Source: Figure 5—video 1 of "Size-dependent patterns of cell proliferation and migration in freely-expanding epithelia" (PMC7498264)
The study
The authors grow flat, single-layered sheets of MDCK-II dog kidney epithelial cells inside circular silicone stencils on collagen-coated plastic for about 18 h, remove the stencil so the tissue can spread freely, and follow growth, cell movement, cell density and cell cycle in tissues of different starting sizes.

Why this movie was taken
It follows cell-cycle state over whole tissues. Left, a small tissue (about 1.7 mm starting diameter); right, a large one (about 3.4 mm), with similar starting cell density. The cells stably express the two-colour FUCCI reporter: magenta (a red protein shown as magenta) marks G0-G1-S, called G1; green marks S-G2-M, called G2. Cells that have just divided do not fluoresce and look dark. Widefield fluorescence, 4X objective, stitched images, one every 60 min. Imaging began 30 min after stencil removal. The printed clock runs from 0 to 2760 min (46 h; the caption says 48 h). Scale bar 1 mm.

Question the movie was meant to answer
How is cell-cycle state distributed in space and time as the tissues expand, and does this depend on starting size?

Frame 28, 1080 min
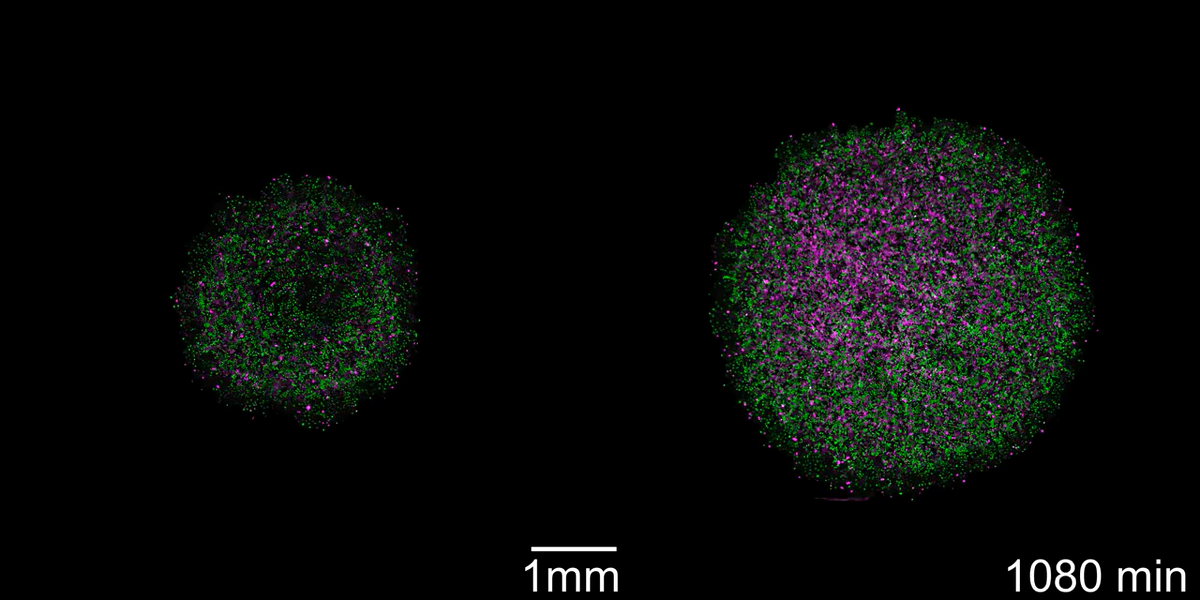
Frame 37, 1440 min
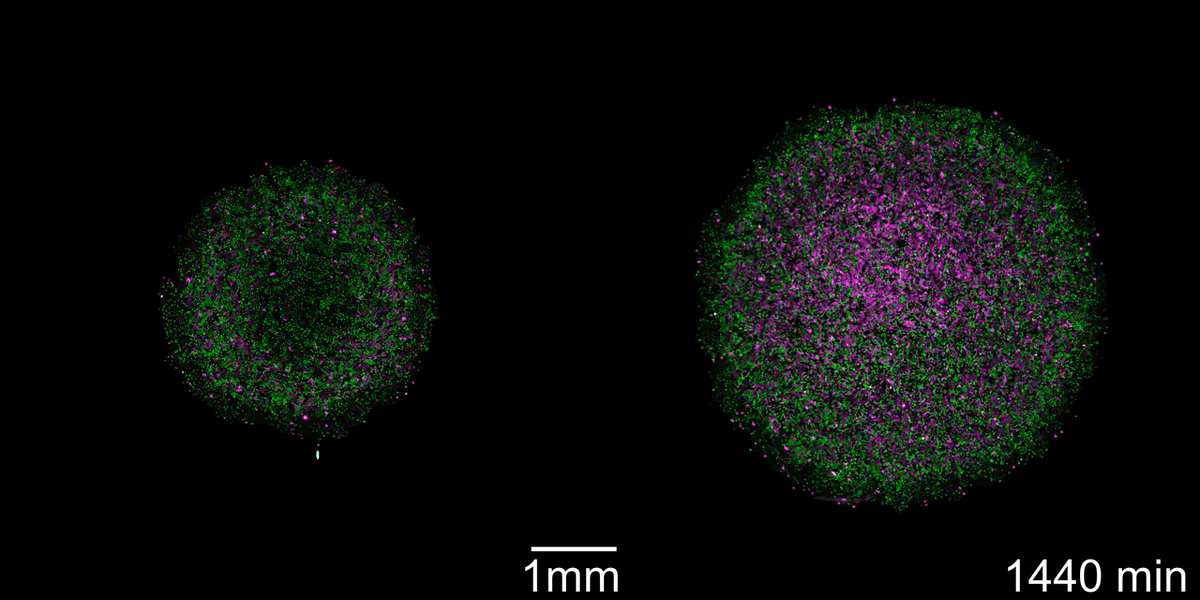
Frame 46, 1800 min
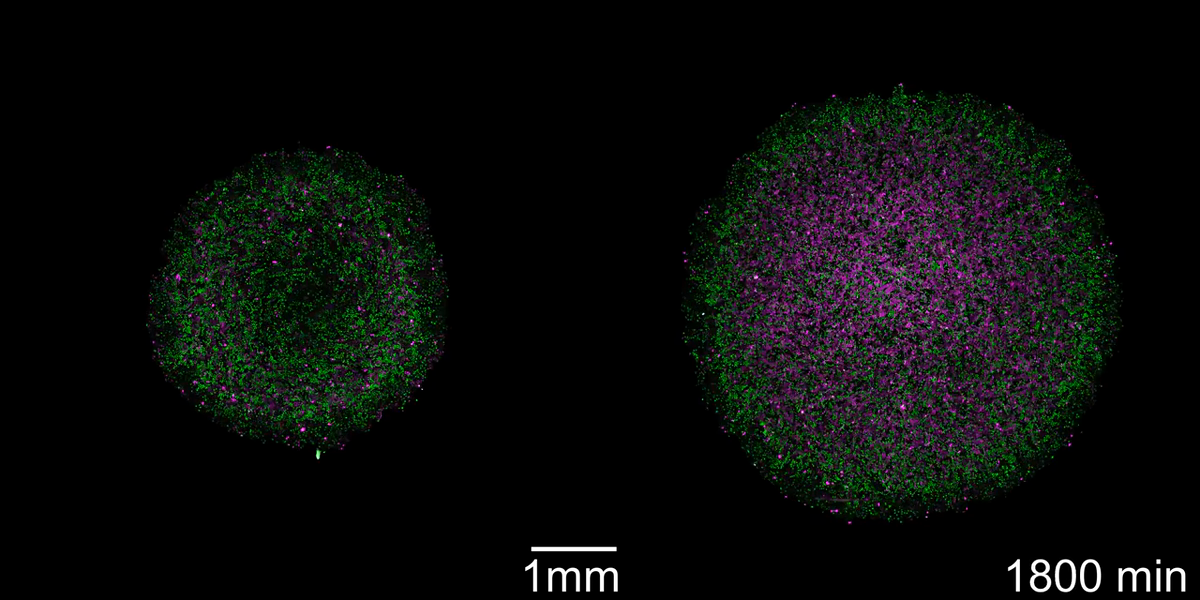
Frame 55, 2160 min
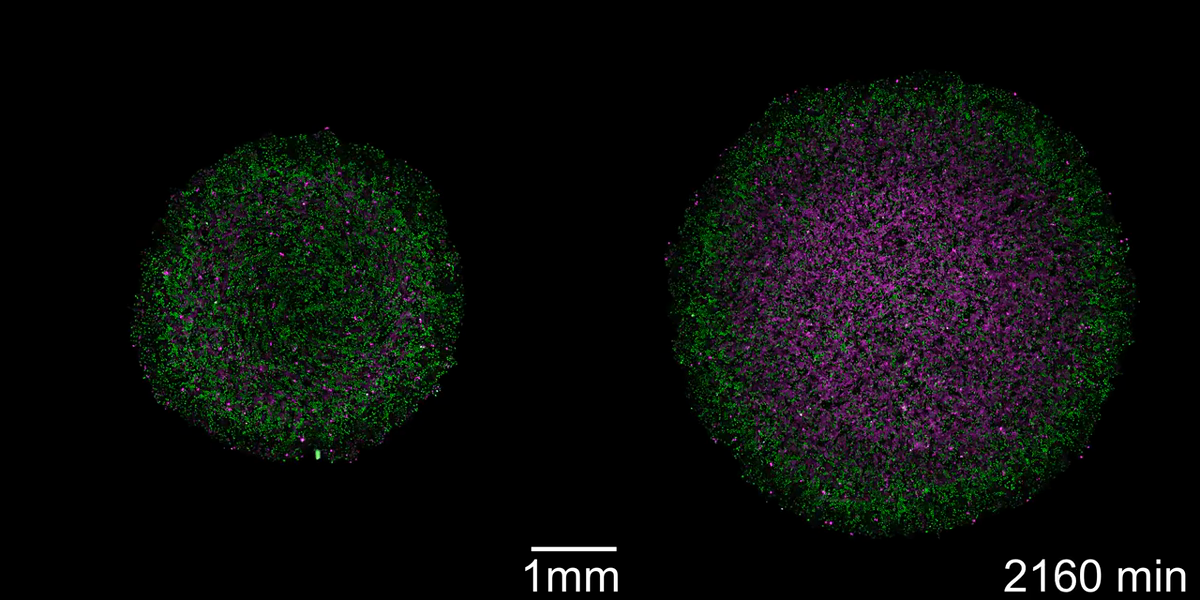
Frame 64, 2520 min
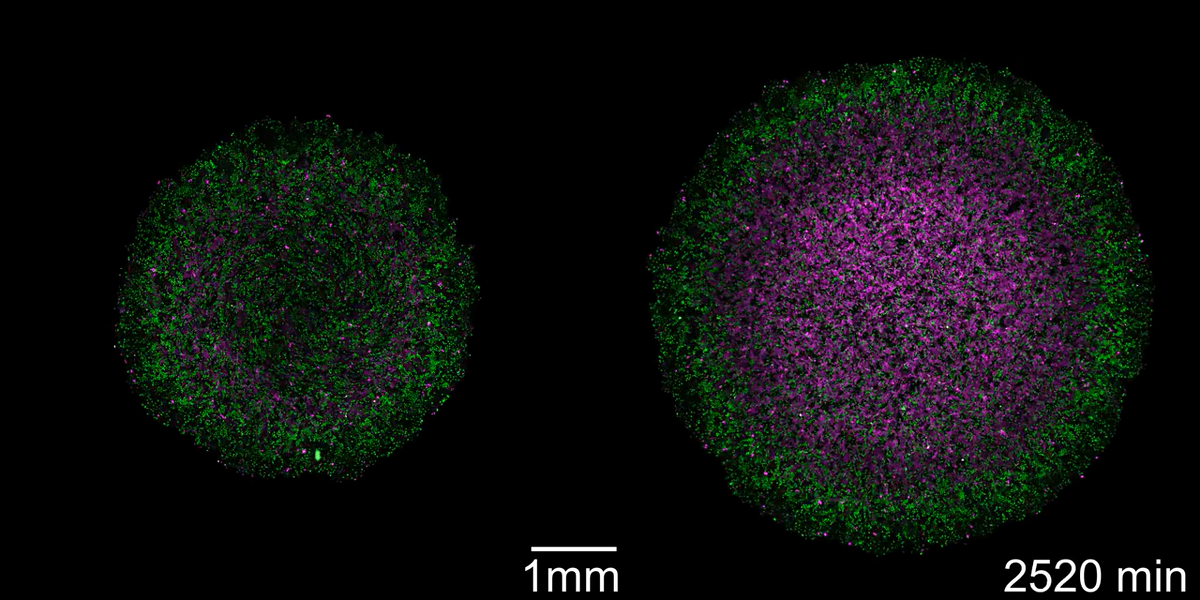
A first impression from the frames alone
Cell-cycle pattern depends on expansion history, not only on current size. Seen: the small tissue passes the large one's starting diameter before 1800 min and ends wider than that, yet has no G1 core. The large tissue already has a G1-rich interior by about 720-1440 min. Inference: central cells may respond to how far they have spread since release, about fivefold in the small centre and 1.7-fold in the large, rather than to current distance from the edge. On this view the small tissue may only be delayed, and could form a core once outward flow at its centre has stopped for about one cycle.

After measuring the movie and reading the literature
Same-sized cell sheets differ by growth history
In one filmed pair, a kidney-cell sheet that has spread to a given width has few centre cells showing the G1 colour, whereas a sheet that started at that width has many; the source paper reports this itself with replicates, and what makes the small sheet different (stretch, crowding or simple delay) is not settled by this movie.

Does an epithelial sheet read its present size, or its past? What is seen here is clear for one pair of tissues. The small tissue reaches the large one's starting diameter at 27-28 h and ends at 4.66 mm. At 19 of 19 matched diameters its centre has a lower G1 share, in every one of 152 sector comparisons: 0.06 against 0.45 at about 3.6 mm and 0.20 against 0.63 at about 4.7 mm. The two tissues did not start quite alike (0.22 and 0.45), so part of this gap may be inherited; the paper's averages, which start equal, show the same result.

The authors say exactly this: memory in the abstract, 'expansion history' in the Discussion, and Figures 5B and 6D at matched size, with 5 small and 11 large tissues. They also report the late G1 rise in small centres. One of their supplements limits the claim: counted over the whole tissue, growth from the same size is the same in both. History marks the interior pattern, not total growth.

The reader adds that cells may answer to cumulative stretch, and that the small tissue may only be late. The flow contrast is real: about 6.5-fold central area gain against 1.7-fold, and 5.5 against 1.55 in phase contrast of the same pair. Over 16 material rings, more stretch goes with less G1 (rho -0.77 to -0.89), which favours the reader. Yet within the small tissue the link fades to -0.31, and three rings of similar gain end at 0.03, 0.09 and 0.42. Since stretch and crowding are nearly one variable here, the movie cannot choose between them.

Lateness fits better, without being proved. Central dilation falls below growth at about 26 h and G1 turns up at 36-40 h, in 8 of 8 sectors. At 46 h the small centre has almost stopped spreading but is still poor in G1, so present flow is not enough. Read by eye, centres at 4.7 thousand cells/mm2 share a similar green fraction (0.21 and 0.23); at 3.5 thousand they agree less well. A published density-only model fits neither centre.

I hold crowding plus a lag at about 60%, stretch memory at about 25%. Untested: whether a core ever forms, since recording stops at 46-48 h, and any causal step. Longer imaging, or changing stretch at fixed density, would be needed. A 2026 paper already argues for pressure history in expanding monolayers.

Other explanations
1. Cumulative stretch itself, as the reader proposed: about 25%. For: across all 16 material rings it correlates strongly with low magenta share (rho -0.89 at 24 h, -0.82 at 36 h, -0.77 at 46 h), as well as or better than recent dilation at the first two times (16 h window: -0.86, -0.81, -0.81). Against: within the small tissue it fades (-0.79, -0.38, -0.31; n = 8), and rings of similar gain (4.2-4.5) end at shares of 0.03, 0.09 and 0.42. With equal starting density and similar division, stretch is nearly the inverse of density, so this movie cannot separate the two.
2. Distance from the free edge alone: under 5% as a full account. At 46 h, 1.5 mm from the edge, 0.23 (small) vs 0.91 (large); at about 1.05 mm, 0.42 vs 0.82; within about 0.6 mm both are low (0.03-0.09). Against this rejection: edge distance does order rings partly (pooled rho 0.56-0.73, large alone 0.98 at 24 h).
3. Instantaneous density only: about 10%. The two-stage model of PMC11947467, integrated by me along eye-read densities, gives 0.39 (small) and 0.38 (large) near 4.7x10^3: little difference, as seen, but far above the observed 0.21 and 0.23, and too high in nearly all other points.
4. Vortex or cell speed: under 10% as the primary cause. The paper notes that G1 rises as the vortex weakens; Fig 3C-D shows vortices peak at about 30-36 h in small tissues and mostly by 24 h in large. Confounded with density.
5. Exposure, display or unequal start: under 5% for the main result; 19 of 19 at all thresholds and the paper's cell counts agree, but part of this pair's gap may come from its unequal start.

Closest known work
PMC7498264 (source; opened, read in large part): the same claim on these tissues, with n = 5 and 11. Left over here is only the per-ring stretch measurement, which does not settle the mechanism.
PMC11947467 (opened, passages): density-dependent two-stage cell-cycle model fitted to this paper's large tissues and applied to the small ones; claims fit of small-tissue edge and expansion speed. In the passages read it makes no claim about small centres and has no memory term.
PMC13494834 (opened, passages): expanding monolayers of different starting density carry pressure history, with 'time-integrated mechanical stress' rather than instantaneous density; differs in varying confinement density, not starting size, and in using YAP and an agent model.
PMC7617330 (not opened, search abstract only): E-cadherin/Wee1 density control of G2/M.
Streichan 2014 (G1 arrest under spatial constraint) is cited by the source; not found and not opened.

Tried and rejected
Blob counts per colour saturate because nuclei merge at 12 um/px; used for direction only (small-centre magenta fraction 0.03 at 30 h, 0.28 at 46 h). A first velocimetry script returned nothing; the second recovers the paper's radial-flow pattern. The expansion video was taken for a replicate until outlines showed the same pair. Time since dilation exceeded growth orders the inner five small rings but fails in the outer ones and depends on a threshold; recent dilation over 8 or 16 h, which needs no threshold, does not order the small rings at 46 h. The two-stage model failed to fit both centres. My first view that cumulative stretch was a poor predictor was too strong: pooled over 16 rings it is among the best.

